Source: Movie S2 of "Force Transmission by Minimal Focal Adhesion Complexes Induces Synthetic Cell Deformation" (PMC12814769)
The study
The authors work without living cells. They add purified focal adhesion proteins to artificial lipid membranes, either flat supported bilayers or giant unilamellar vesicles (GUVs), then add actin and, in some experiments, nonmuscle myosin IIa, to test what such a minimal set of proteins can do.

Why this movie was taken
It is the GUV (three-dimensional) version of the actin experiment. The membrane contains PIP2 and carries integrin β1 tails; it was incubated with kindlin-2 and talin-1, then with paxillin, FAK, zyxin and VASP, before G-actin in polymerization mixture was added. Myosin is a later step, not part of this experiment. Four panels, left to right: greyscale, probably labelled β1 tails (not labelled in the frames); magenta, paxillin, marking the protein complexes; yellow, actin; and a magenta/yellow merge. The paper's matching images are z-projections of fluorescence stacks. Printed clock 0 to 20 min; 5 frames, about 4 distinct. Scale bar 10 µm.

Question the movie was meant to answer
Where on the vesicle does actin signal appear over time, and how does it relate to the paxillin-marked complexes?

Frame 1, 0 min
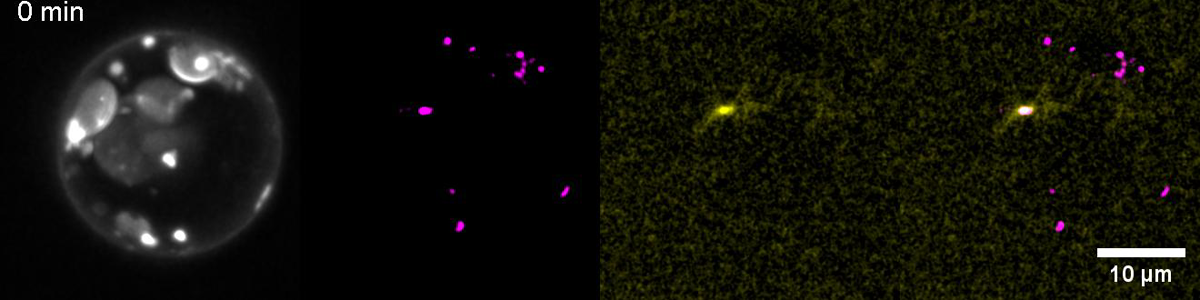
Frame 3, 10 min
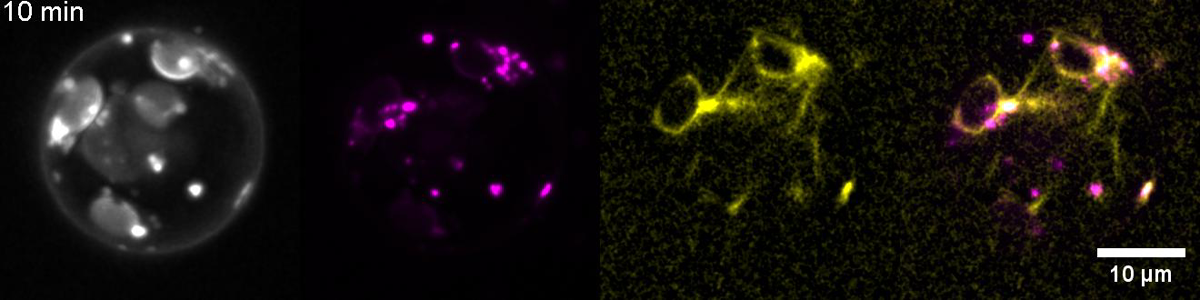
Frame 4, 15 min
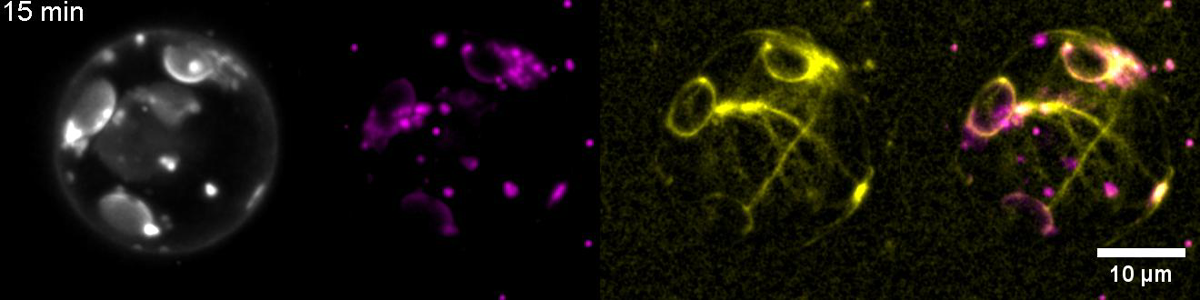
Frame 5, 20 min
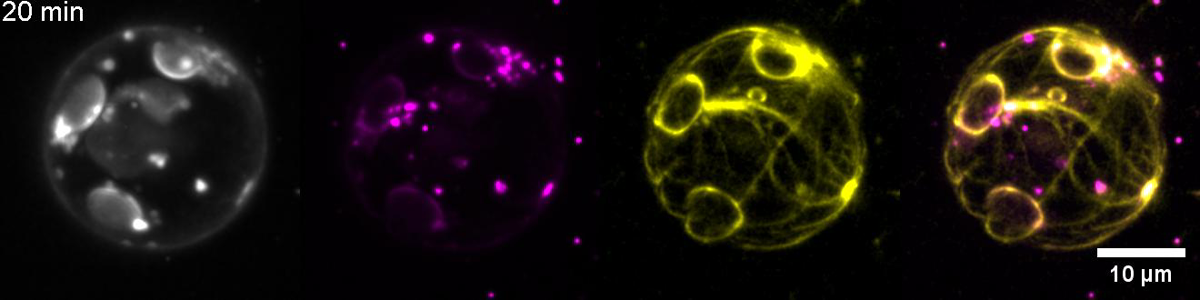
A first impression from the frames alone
Actin precedes paxillin at one site, the reverse of the expected order. At 10 min a bright actin patch extends from the first hub with no clear paxillin spot on it. At 15 and 20 min a discrete paxillin cluster sits at about that place inside the thickened bundle. The background implies that complexes form first and actin follows. Here actin may have captured a drifting complex, gathered sparse complexes along a bundle, or carried one sideways as filaments grew. That would make the relationship reciprocal: actin would also organise the adhesion complexes and could grow secondary hubs. Arrival from another depth or chance overlap in a projection remains possible.

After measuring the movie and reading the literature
Adhesion spot brightens late, but was already there
At one site on one artificial vesicle, adhesion protein seemed to arrive after actin, but a faint spot was already there and the movie's clipped display hid it; what is left is one spot that became about nine times brighter for an unknown reason.

The first reader saw actin at one place on one vesicle before paxillin, and suggested that actin may build secondary adhesion hubs. At 15 and 20 minutes a bright paxillin spot does sit in the thick bundle, 2.8 µm from the hub. Actin was strong there by 10 minutes, with a weak bump at 0 and 5.

The claim that paxillin was absent does not hold. At 10 minutes raised gain shows a faint discrete spot on the actin patch, about one ninth of its later contrast. A random interior position matched it in 2 of 3000 draws, and an actin-rich one in 1 of 59. At 0 and 5 minutes the magenta panel is clipped to zero at this place. The paper's Fig. 3d shows the same vesicle less clipped: a clear spot at 'start' about 2.6 µm right of the hub, and a faint one at 5 minutes. The first reader named this as the result that would refute the idea. The figure was read by eye and faint actin is present from the start, so strict order is unresolved; but nothing shows actin first.

One change is real. The spot became about nine times brighter between 10 and 20 minutes, and β1 tails rose with it, while 23 of 35 spots kept their contrast. It was not alone: five weak spots grew 1.5 to 4 fold, and six other strong spots were new, five of them outside the vesicle and one inside away from actin. Growth did not follow actin: 1 of 10 interior spots on strong actin grew, against 5 of 16 elsewhere (Spearman 0.05, p = 0.81). These numbers are small.

The cause is untested. An aggregate may have landed, the complex may have grown, or the moving inner membrane may have brought it into view. No wash is described for vesicles, so free protein may remain. Against landing, this spot carries β1 while the measured newcomers carry little. Transport by actin is not excluded, as one faint neighbour 1.4 µm away has no later partner, but it is too dim to be the source.

In the flat-bilayer movie six main paxillin spots persist while filaments grow past, and no comparable new one forms: 0 of 1 testable movies. The other four begin with a finished network and myosin. Feedback of actin on clustered regulators is known for other proteins. Here the apparent reversal is mainly a clipping artefact plus one unexplained brightening.

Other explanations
1. An aggregate landed on or fused with the faint site (about 40% as cause of brightening). For: six other strong newcomers from 10 to 20 min, five outside and one inside off actin. Against: the inside newcomer and the outside particles measured have β1 contrast -1 to 8.5, this spot about 40.
2. Local growth by recruiting paxillin and β1 (about 30%). For: both rise together; five other weak spots grew 1.5-4 fold, some where actin also rose. Against: none grew 9-fold in place.
3. Depth or focus change, or the nearby inner membrane moving (about 25%). For: that membrane changes shape between 10 and 15 min; the figure spot is clear at start and faint at 10 min. Against: 23 of 35 spots keep their intensity. Cannot be run: no z-stack.
4. Actin captured, gathered or carried complexes (about 5-10%). For: actin was strong at this site before the main brightening. Against: of 10 interior spots on strong actin at 10 min only this one grew, against 5 of 16 off it; growth does not correlate with actin (Spearman 0.05, p = 0.81). Donor test: 2 of 26 spots at 10 min lack a partner at 20 min, both faint; one, at (123,96), is about 1.4 µm away, so a small move is possible, but its contrast of 15 is far too low to supply 153.
5. Display scaling: excluded for 10 versus 20 min; explains apparent absence at 0-5 min.
6. Actin bleed-through: unlikely for the bright spot, since bright bundle stretches beside it have low magenta; not excluded for the faint 10-min spot (1/59 chance test on actin argues against).

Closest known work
PMC12814769 (source, opened): same vesicle; does not claim reverse order, and its Fig. 3d contradicts it.
PMC4543927 (opened at passages), nearest opened for the idea: Lamellipodin binds actin and clusters VASP on filament sides; growing actin feeds back on its regulators. Same idea, different proteins, no paxillin.
PMC13507320 (opened at passages): β1/kindlin/talin/paxillin/FAK condensates on PIP membranes; the same core proteins; passages read do not treat actin-driven recruitment.
PMC6624021 (abstract only): LAT condensates associate and co-move with actin in a reconstituted actomyosin system.
PMC8791637 (abstract only): Cas and FAK condensates cluster integrin.
Left as new: only one unexplained 9-fold brightening at one site; no new ordering.

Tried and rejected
Display rescaling as cause of the 10-20 min rise: rejected by 23 of 35 stable spots. Growth tied to actin: no correlation. Neighbour donor: only two faint unmatched spots. Movie paxillin at 0-5 min as proof of absence: rejected, clipped. Actin registration failed at 0 min, so hub-relative positions were used. Newcomer counts at 15 min not used because magenta scaling differs. Corrected from my first draft: 23 persistent spots, not 25, and it is not true that no other spot grew.

